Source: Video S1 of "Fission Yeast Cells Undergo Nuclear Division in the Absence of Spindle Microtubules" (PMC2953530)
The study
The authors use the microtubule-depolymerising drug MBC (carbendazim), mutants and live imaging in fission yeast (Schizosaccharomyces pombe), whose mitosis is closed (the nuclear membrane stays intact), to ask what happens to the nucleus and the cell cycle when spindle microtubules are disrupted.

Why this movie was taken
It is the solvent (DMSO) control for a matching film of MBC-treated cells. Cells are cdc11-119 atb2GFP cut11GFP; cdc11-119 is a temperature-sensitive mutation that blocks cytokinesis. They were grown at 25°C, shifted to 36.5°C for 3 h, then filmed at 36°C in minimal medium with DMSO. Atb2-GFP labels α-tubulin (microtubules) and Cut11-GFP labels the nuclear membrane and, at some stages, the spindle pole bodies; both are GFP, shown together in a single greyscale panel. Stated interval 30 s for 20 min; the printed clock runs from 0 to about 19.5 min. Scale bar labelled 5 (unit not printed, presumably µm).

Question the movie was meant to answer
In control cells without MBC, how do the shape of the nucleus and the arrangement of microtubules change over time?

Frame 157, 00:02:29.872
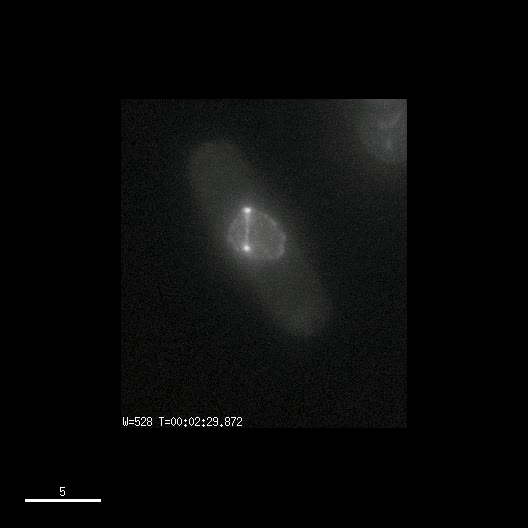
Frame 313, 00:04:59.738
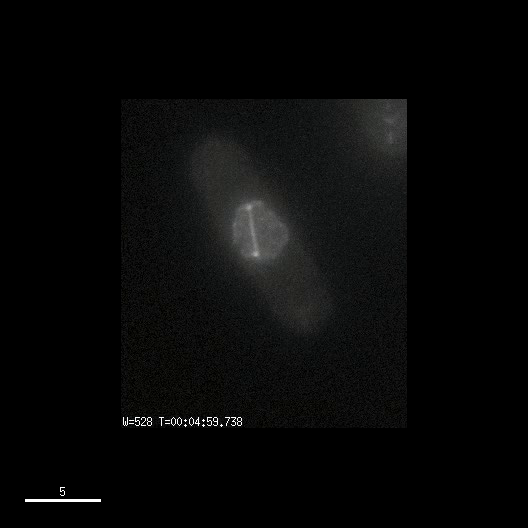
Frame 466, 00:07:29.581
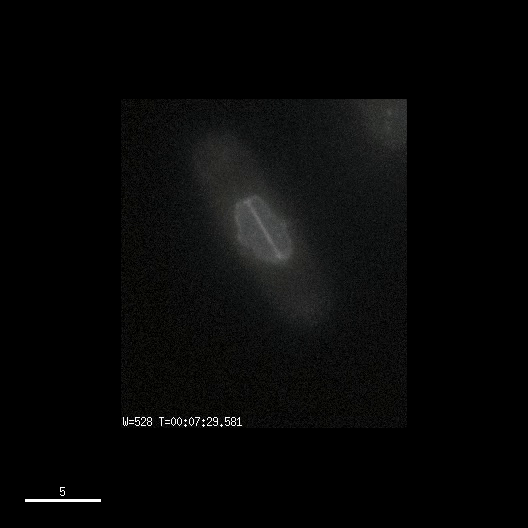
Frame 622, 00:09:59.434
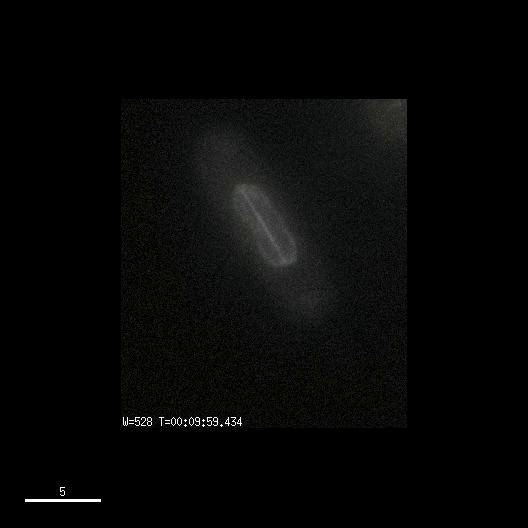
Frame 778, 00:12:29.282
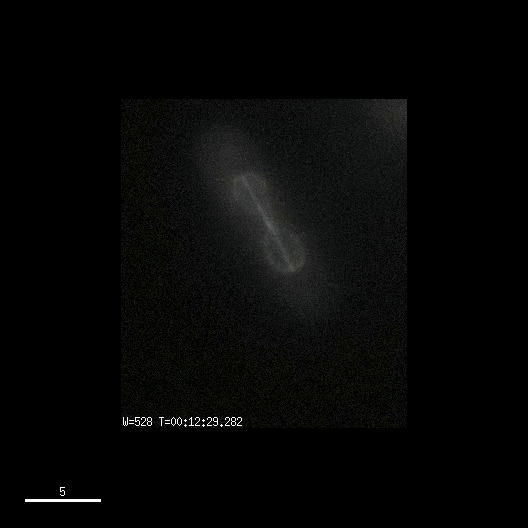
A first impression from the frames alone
Envelope corners and peaks appear away from the spindle poles as the spindle starts to lengthen. Seen: at about 5.5-6.5 min the near-round Cut11 outline becomes angular. A pointed corner forms on the flank opposite the spindle, then one or two small bumps replace it. By 7-7.5 min the more obvious bulge is on the other flank. Weaker corners on the original flank show at about 2.5 and 4 min. None has a pole or a visible microtubule at its tip, so a direct push by the spindle does not explain them. Inference: the envelope may gain slack area before the spindle takes it up, so membrane supply could be timed by the cell cycle rather than by spindle force. That would make these peaks a small, short-lived counterpart of the irregular bulging in the MBC film. Alternatives are a tether to ER, cortex or chromatin, an unseen cytoplasmic microtubule, or a focal slice through a wrinkled surface.

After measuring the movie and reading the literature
Nucleus briefly crumples early in spindle lengthening
In the one drug-free dividing yeast cell filmed (1 of 1), the outline of the nucleus turned angular and dented for about three minutes, away from the spindle ends, before the nucleus stretched and smoothed out; the cause is untested, but it resembles a mild version of the rippling reported in cells without microtubules.

Three things come first. This is one nucleus in one film (1 of 1), no second control film exists, and one plane cannot show whether the envelope gained area. The shape change is seen; its cause is untested.

Fission yeast divides its nucleus inside an intact envelope, which must enlarge before one nucleus becomes two. In this DMSO control the outline grows corners away from the spindle poles. Enlarged timepoints show an angular outline by 4.5-5.5 minutes, one sharp right-flank peak at 6.0, two bumps at 6.5, a left-flank dent and bulge at 7.5, and a smooth ellipse from 8.0. The deepest concavity away from the poles is -0.49 per um or deeper in 7 of 7 frames from 4.5 to 7.5 minutes and shallower than -0.3 in all 12 others.

Several checks weaken this. Only 5 of 7 frames stand out at half resolution, two overlap under heavier smoothing, and added noise makes every range overlap. Sharpness of the convex corners and departure from an ellipse do not separate the window. I chose concavity after seeing the data. The eye and the dimmer but smooth 8-9 minute frames still argue against pure noise.

The spindle begins lengthening by 3 minutes, so the main deformation follows its first growth and precedes most elongation of the nucleus. The envelope extends past the upper pole rather than being tented by it. No excess signal lay outside 15 sampled points in five frames, but that test had no positive control.

In one MBC-treated nucleus (S2), concavity passes -0.3 in 0 of 8 sampled timepoints before 8 minutes and 11 of 12 afterwards, as the pole signal falls. Pole signal also falls in the control, though from the start. S3 shows protrusions by eye. In S7, 3 of 47 measurements are below -0.2, but I had preselected round nuclei.

The source Discussion already proposes rapid ER-to-envelope membrane redistribution, puts ruffling at the anaphase B stage, and expects it to be more obvious without a stretching spindle. Fig 3E shows this cell but omits the sharpest frames; Fig 7 draws smooth control nuclei. Mitotic envelope expansion and its CDK-lipin timing are known.

I read this as a mild, brief case of a known phenomenon, about 50% likely. What is left as new is its visibility in one control nucleus. Spindle rotation against attached chromatin, or a shifting focal slice, remain open; 3D imaging of many control nuclei would decide.

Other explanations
1. Local forces without membrane gain: spindle rotation with chromatin/nucleolar attachment, ER or cortex tether (about 22%). For: the spindle turns to the cell axis in this interval and corners move between flanks. Against: S2 bulges similarly with no spindle. Not tested: no chromatin, ER or actin marker in S1.
2. Changing focal slice through a tilted or wrinkled nucleus (about 13%). For: one plane, unstable apparent volume. Against: consecutive frames, smooth before and after. Not testable without z.
3. Noise, bleaching or pore-signal beads (about 9%). For: added-noise ranges overlap in 7 of 7 window frames; bright beads sit at the 6.0 and 6.5 bumps. Against: dimmer 8-9 min frames are smooth; 5 of 7 survive half resolution.
4. Unseen cytoplasmic microtubule (about 5%). Against: signal just outside the three sharpest points in each of 5 frames never exceeds +0.9 robust sd (0 of 15), but there was no positive control and two values were oddly low (-10.8, -4.9), so the test is weak.
5. Direct spindle push at the poles (about 1%): contradicted by peak positions.

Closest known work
Nearest: PMC2953530 (source, opened): same stage and proposed cause, much larger, in drug-treated or mutant cells. What is left as new: only that a small, brief version is visible in its own control, in one nucleus.
PMC1993828 (opened, passages): 26% envelope area gain in early anaphase B in under 5 min, from a probable ER reservoir; no transient corners in passages read.
PMC4728079 (opened, passages): CDK inactivation of lipin drives mitotic envelope expansion (33%), so cell-cycle timing is already known.
PMC7619396 (opened, passages): lipid source for expansion; spindles buckle when it fails.
PMC4813296 (opened, passages): blocking fatty acid synthase limits expansion; Cut11-GFP cross-section over time.
PMC12871194 (opened, passages): envelope compression slows spindles.
PMC6829894 (review, opened, passages): microtubule-driven deformations, mainly near the pole, and chromatin tethers.
PMC12090705, PMC10298490, PMC2953529: search openings only.

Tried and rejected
Otsu-mask and simple radial contours failed on glow; numbers not used. Ellipse RMS, solidity and convex corner sharpness did not discriminate; concavity was adopted afterwards. Automatic spindle length fails after 7 min, so poles were hand-set. First S2 crop missed the nucleus, redone. Spheroid area, and the perimeter rise as evidence of area gain, were rejected as unreliable. 'Corners come before spindle lengthening' was rejected for the main deformation: lengthening starts by about 3 min. S7 is not a clean negative: it carries MBC and LatA, and my filter preselected round nuclei.

